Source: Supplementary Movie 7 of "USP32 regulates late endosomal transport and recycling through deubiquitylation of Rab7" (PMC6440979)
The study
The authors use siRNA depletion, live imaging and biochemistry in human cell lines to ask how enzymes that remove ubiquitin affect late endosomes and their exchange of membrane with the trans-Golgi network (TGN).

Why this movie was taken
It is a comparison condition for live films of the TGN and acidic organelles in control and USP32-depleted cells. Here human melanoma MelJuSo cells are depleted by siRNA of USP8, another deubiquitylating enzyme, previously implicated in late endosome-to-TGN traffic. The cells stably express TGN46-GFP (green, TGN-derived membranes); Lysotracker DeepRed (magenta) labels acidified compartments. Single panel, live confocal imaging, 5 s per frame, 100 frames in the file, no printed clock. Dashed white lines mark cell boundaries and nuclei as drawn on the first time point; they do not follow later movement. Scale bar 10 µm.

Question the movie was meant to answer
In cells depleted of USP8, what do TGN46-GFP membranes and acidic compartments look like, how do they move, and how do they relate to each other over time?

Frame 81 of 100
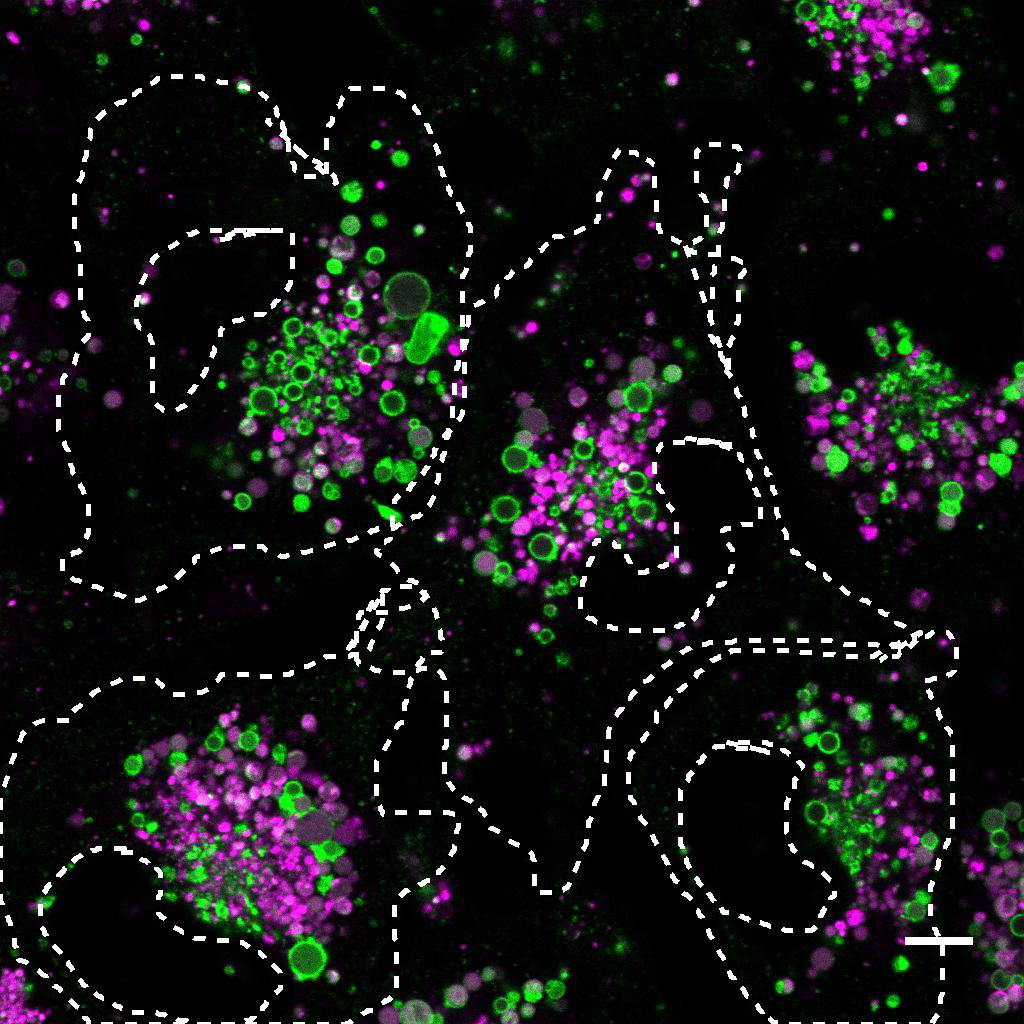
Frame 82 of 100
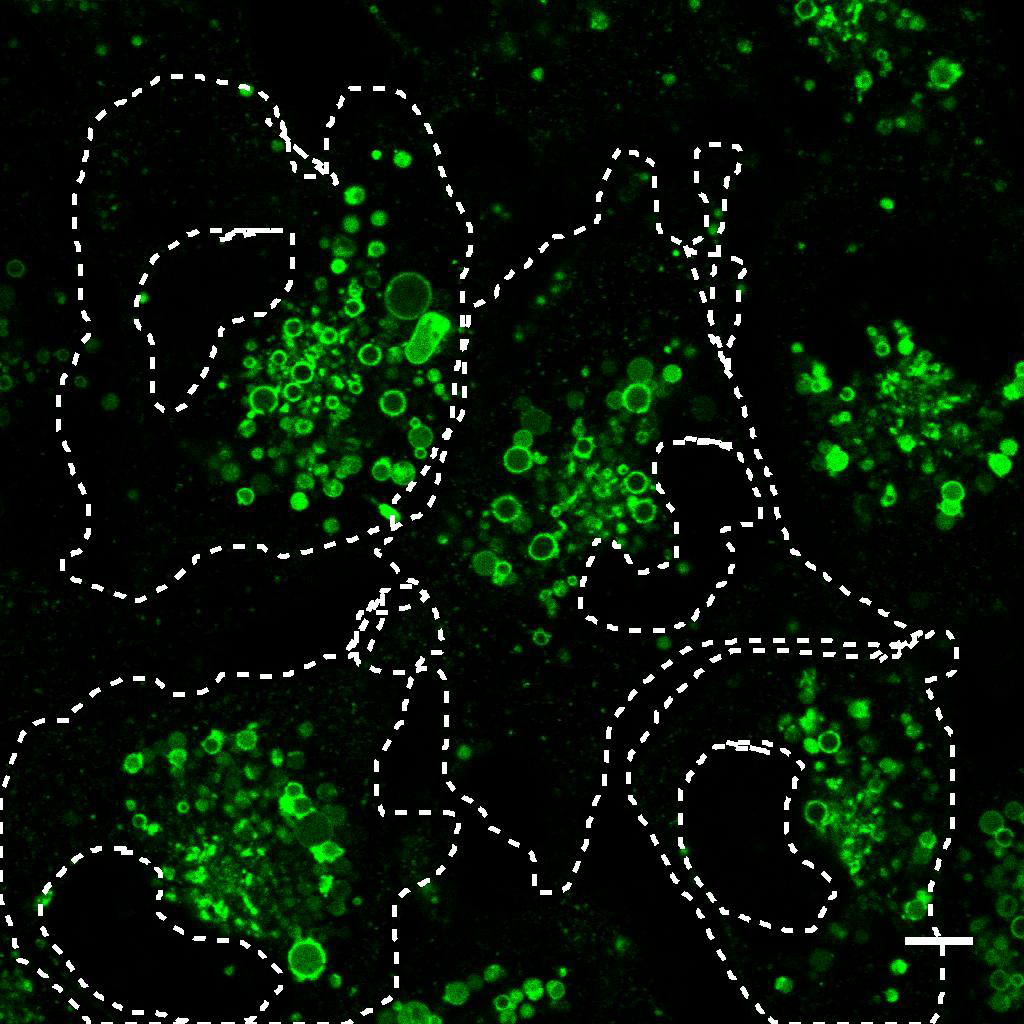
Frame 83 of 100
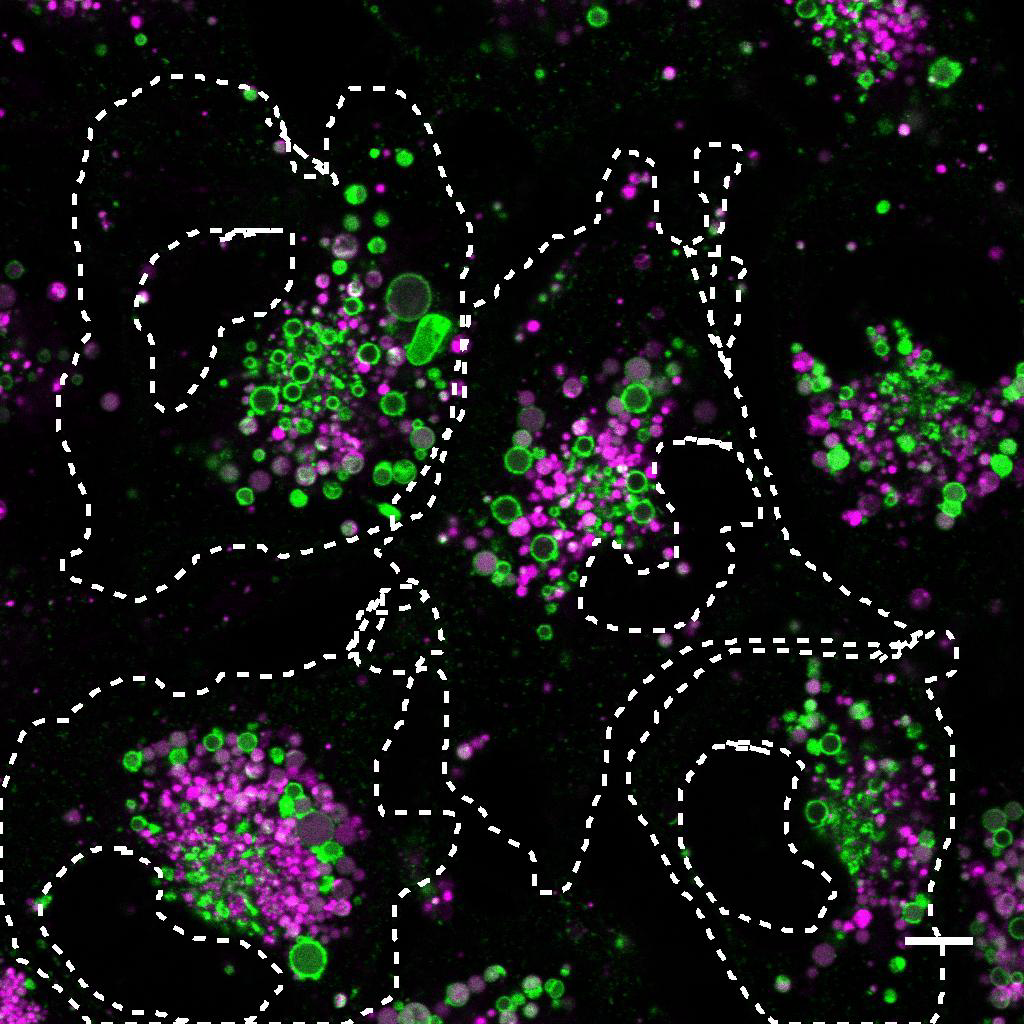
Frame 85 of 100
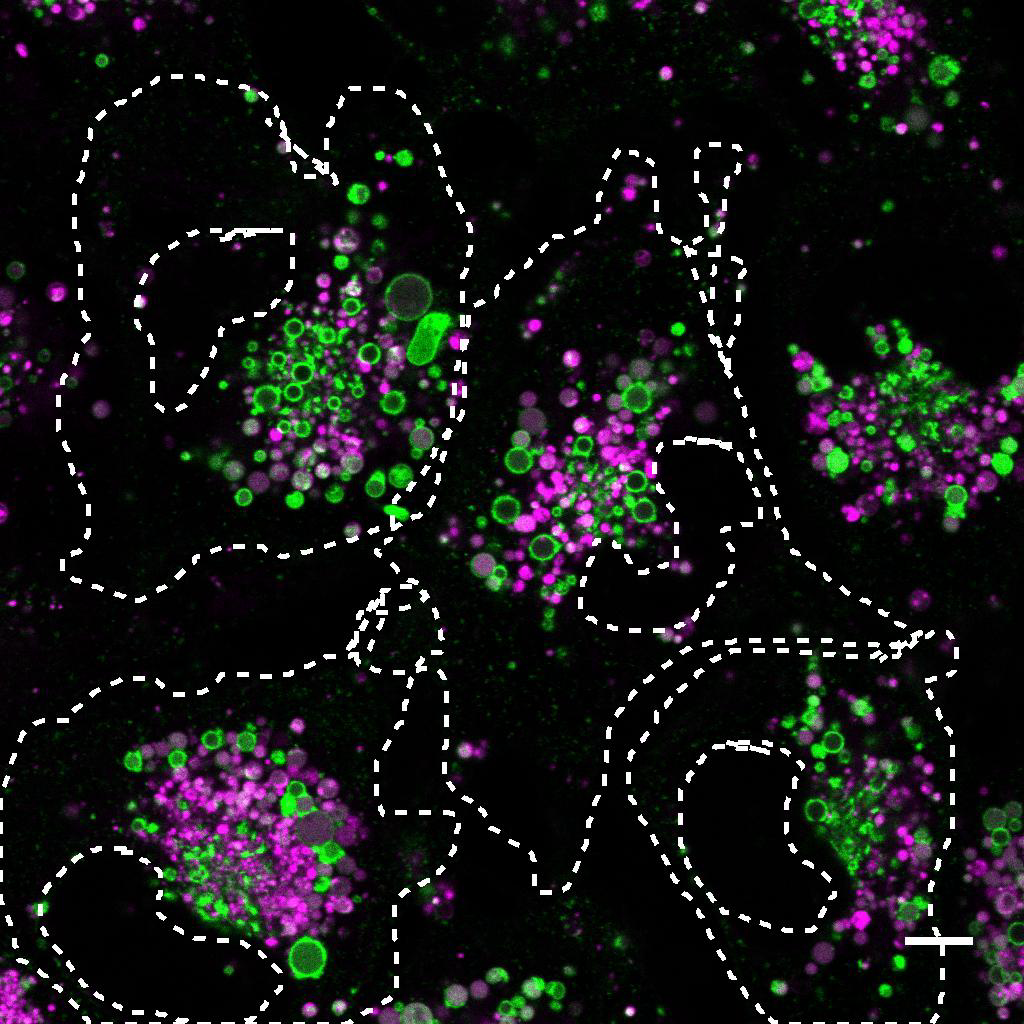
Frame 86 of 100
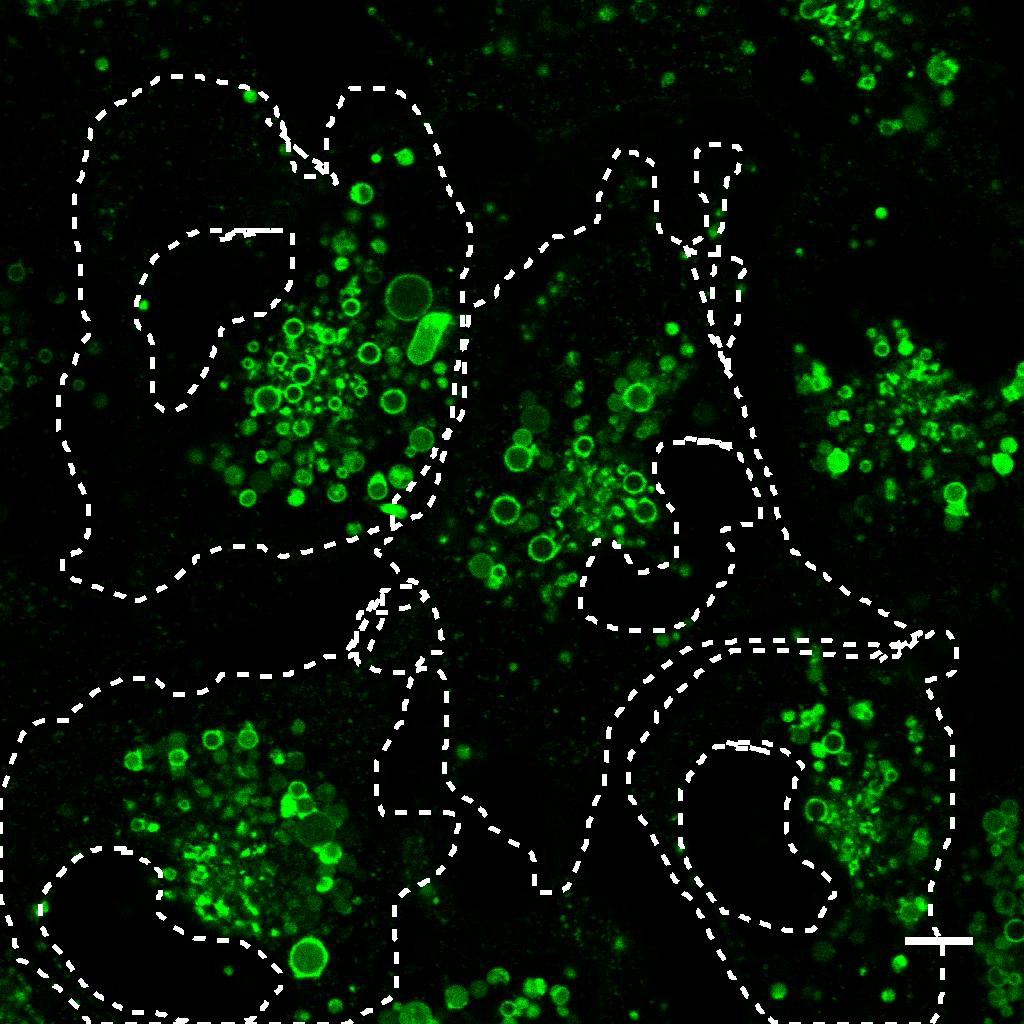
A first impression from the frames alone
Acidic organelles carry TGN46 as filled discs without a bright rim, while bright TGN46 rings are mostly not acidic. Frames lacking the far-red channel give a natural single-channel view. Many acidic organelles remain as dim, evenly filled TGN46 discs, whereas the bright rings and packed body lack clear Lysotracker. Loss of the rim together with a filled lumen is what sorting of TGN46 from the limiting membrane onto internal vesicles would give. TGN46 is a type I membrane protein; if the GFP is on its cytosolic tail, as the name suggests, it would end up inside those vesicles and could be partly shielded from acid. USP8 normally removes ubiquitin from endosomal cargo, so TGN46 that stays ubiquitylated could be diverted to this route. That is inference; out-of-focus membrane is the main alternative.

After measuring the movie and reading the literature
Golgi-protein rings are rarely acidic without USP8
In one field of cells short of the enzyme USP8, only 2 of 27 large vesicles outlined by a Golgi protein were acidic, whereas 31 of 51 vesicles filled with it were.

The tests that would settle the mechanism cannot be run here. The film has no z-stack, no EM, no confirmed tag side and no ubiquitylation data, and there is only one siUSP8 field. What follows is a claim about where the signal lies.

TGN46 is a membrane protein that normally cycles between the trans-Golgi network and endosomes. In USP8-depleted cells it appears as bright rings with dark centres and as evenly filled discs. Frames lacking magenta are an export fault, since the authors' zoom of the same recording keeps it, but they give a clean view of the green.

In the first frame 2 of 27 large rings are acidic, against 31 of 51 filled objects, and none of 23 bright rings is. Rings are mostly non-acidic in five of five clusters. Filled objects are mostly acidic in only three of five. At the largest sizes 4% of acidic and 78% of non-acidic vesicles are rimmed; at 8-11 pixels the difference shrinks to 10% and 34%, or 11% and 21% with stricter detection. The firm half is therefore that bright rings lack acidity. Filling is not specific: 20 of 51 filled objects are non-acidic. The large vacuole the first reader chose also keeps a weak rim.

In the USP32 film 79% of the largest acidic vesicles are rimmed, though only 46% at 8-11 pixels. So the method can see a rim on an acidic vesicle, and the two depletions look different although the paper calls them similar. With one field each, this is a lead. Controls have too few large vesicles to test.

Bleed-through is unlikely: green does not rise with magenta in acidic siUSP8 vesicles, and an edge cell has bright magenta vesicles with little green. Control cells do show a positive relation, perhaps from crowding, and no unlabelled control exists. Blur is disfavoured by same-size rings and an idealised shell model, without being excluded.

If GFP is cytosolic, green in the lumen suggests internal vesicles or engulfed membrane. USP8 loss elsewhere gives endosomes with abundant internal vesicles and K63-ubiquitin on endosomes. But the source names the reporter both TGN46-GFP and GFP-TGN46, and ESCRT-0 is reduced without USP8 in worms. Lumenal GFP remains a plain alternative.

Fig. 3 and Supplementary Fig. 3, the figures tied to this movie, show no siUSP8 TGN46 cells. The nearest known result is the source's own statement of accumulation on acidic organelles. What is left as new is the rim-versus-lumen split by acidity. Tag position, z-stacks and immuno-EM in both depletions would decide it.

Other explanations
1. Lumenal GFP from a lumenally tagged reporter, or a protease-resistant GFP fragment: about 25%. For: tag naming inconsistent. Against: Methods construct name TGN46-GFP. Untested.
2. Autophagic or other engulfment of TGN membrane: about 15%. Untested. The filled non-acidic bodies fit it.
3. Out-of-focus limiting membrane: about 10-15%. For: single plane, no z-stack; the small size class barely separates. Against: same-size rings in the same film and rimmed acidic organelles in siUSP32; a scatter-free shell model looks filled only near the pole (z/R about 0.9), with apparent radius 4-8 px, whereas discs are 9-14 px. The model gives unrealistically dark centres, so it is only supportive.
4. Dye bleed-through or autofluorescence: about 5%. Against: no positive green-red relation among acidic siUSP8 organelles (rho -0.12, p=0.22, n=111) and bright Lysotracker objects with little green in an edge cell. For: siCtrl does show a positive relation (rho 0.55, n=90), which may be crowding near the TGN or a small leak; no unlabelled control exists.
5. Dye dilution making large ring vacuoles look non-acidic: about 15%, would change the acidity claim only. Untested.
Percentages overlap because rivals can co-exist.

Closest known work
Nearest, PMC6440979 (source, opened in passages): same film, TGN46-GFP accumulation with acidic endosomes. Left as new: which vesicles are rimmed or filled by acidity, and the apparent difference between siUSP8 and siUSP32.
PMC11584181 (opened in passages): USP8/usp-50 loss gives enlarged early endosomes with abundant intraluminal vesicles and reduced lysosomes; worm Golgi marker and retromer unchanged; the passages do not report TGN46.
PMC10783432 (opened in passages): siUSP8 HeLa cells accumulate K63-ubiquitin on enlarged early endosomes, as with TSG101 loss; none of the passages returned reports TGN46.
PMC6925526 (opened in passages, review): USP8 in retromer-dependent M6PR return to the TGN.
PMC4930482 (opened in passages): MelJuSo study from the same group; constructs described in its supplement, so tag side unresolved. I infer it is the cited construct source.
PMC3534617 and PMC8337054 (abstract only): ubiquitin- or ESCRT-directed delivery of Golgi or lysosomal membrane proteins into the lytic lumen in plants and human cells; same principle, not USP8 or TGN46.

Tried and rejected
Automated tracking over 100 frames lost many organelles (template correlation down to -0.02); its time courses, including some apparent ring-to-disc changes, are discarded, so conversion is neither shown nor excluded. Loose first detection (5,599 objects) included clutter and spots; the stricter sets are used. Below 8 px rim and filling cannot be separated. A biological cause for the missing magenta was rejected. Grey levels are not calibrated between films. In siUSP32 frame 1 the ring-acidity association itself was not significant (p = 0.17; only 6 non-acidic objects), although rim/centre rose with Lysotracker (rho +0.43).

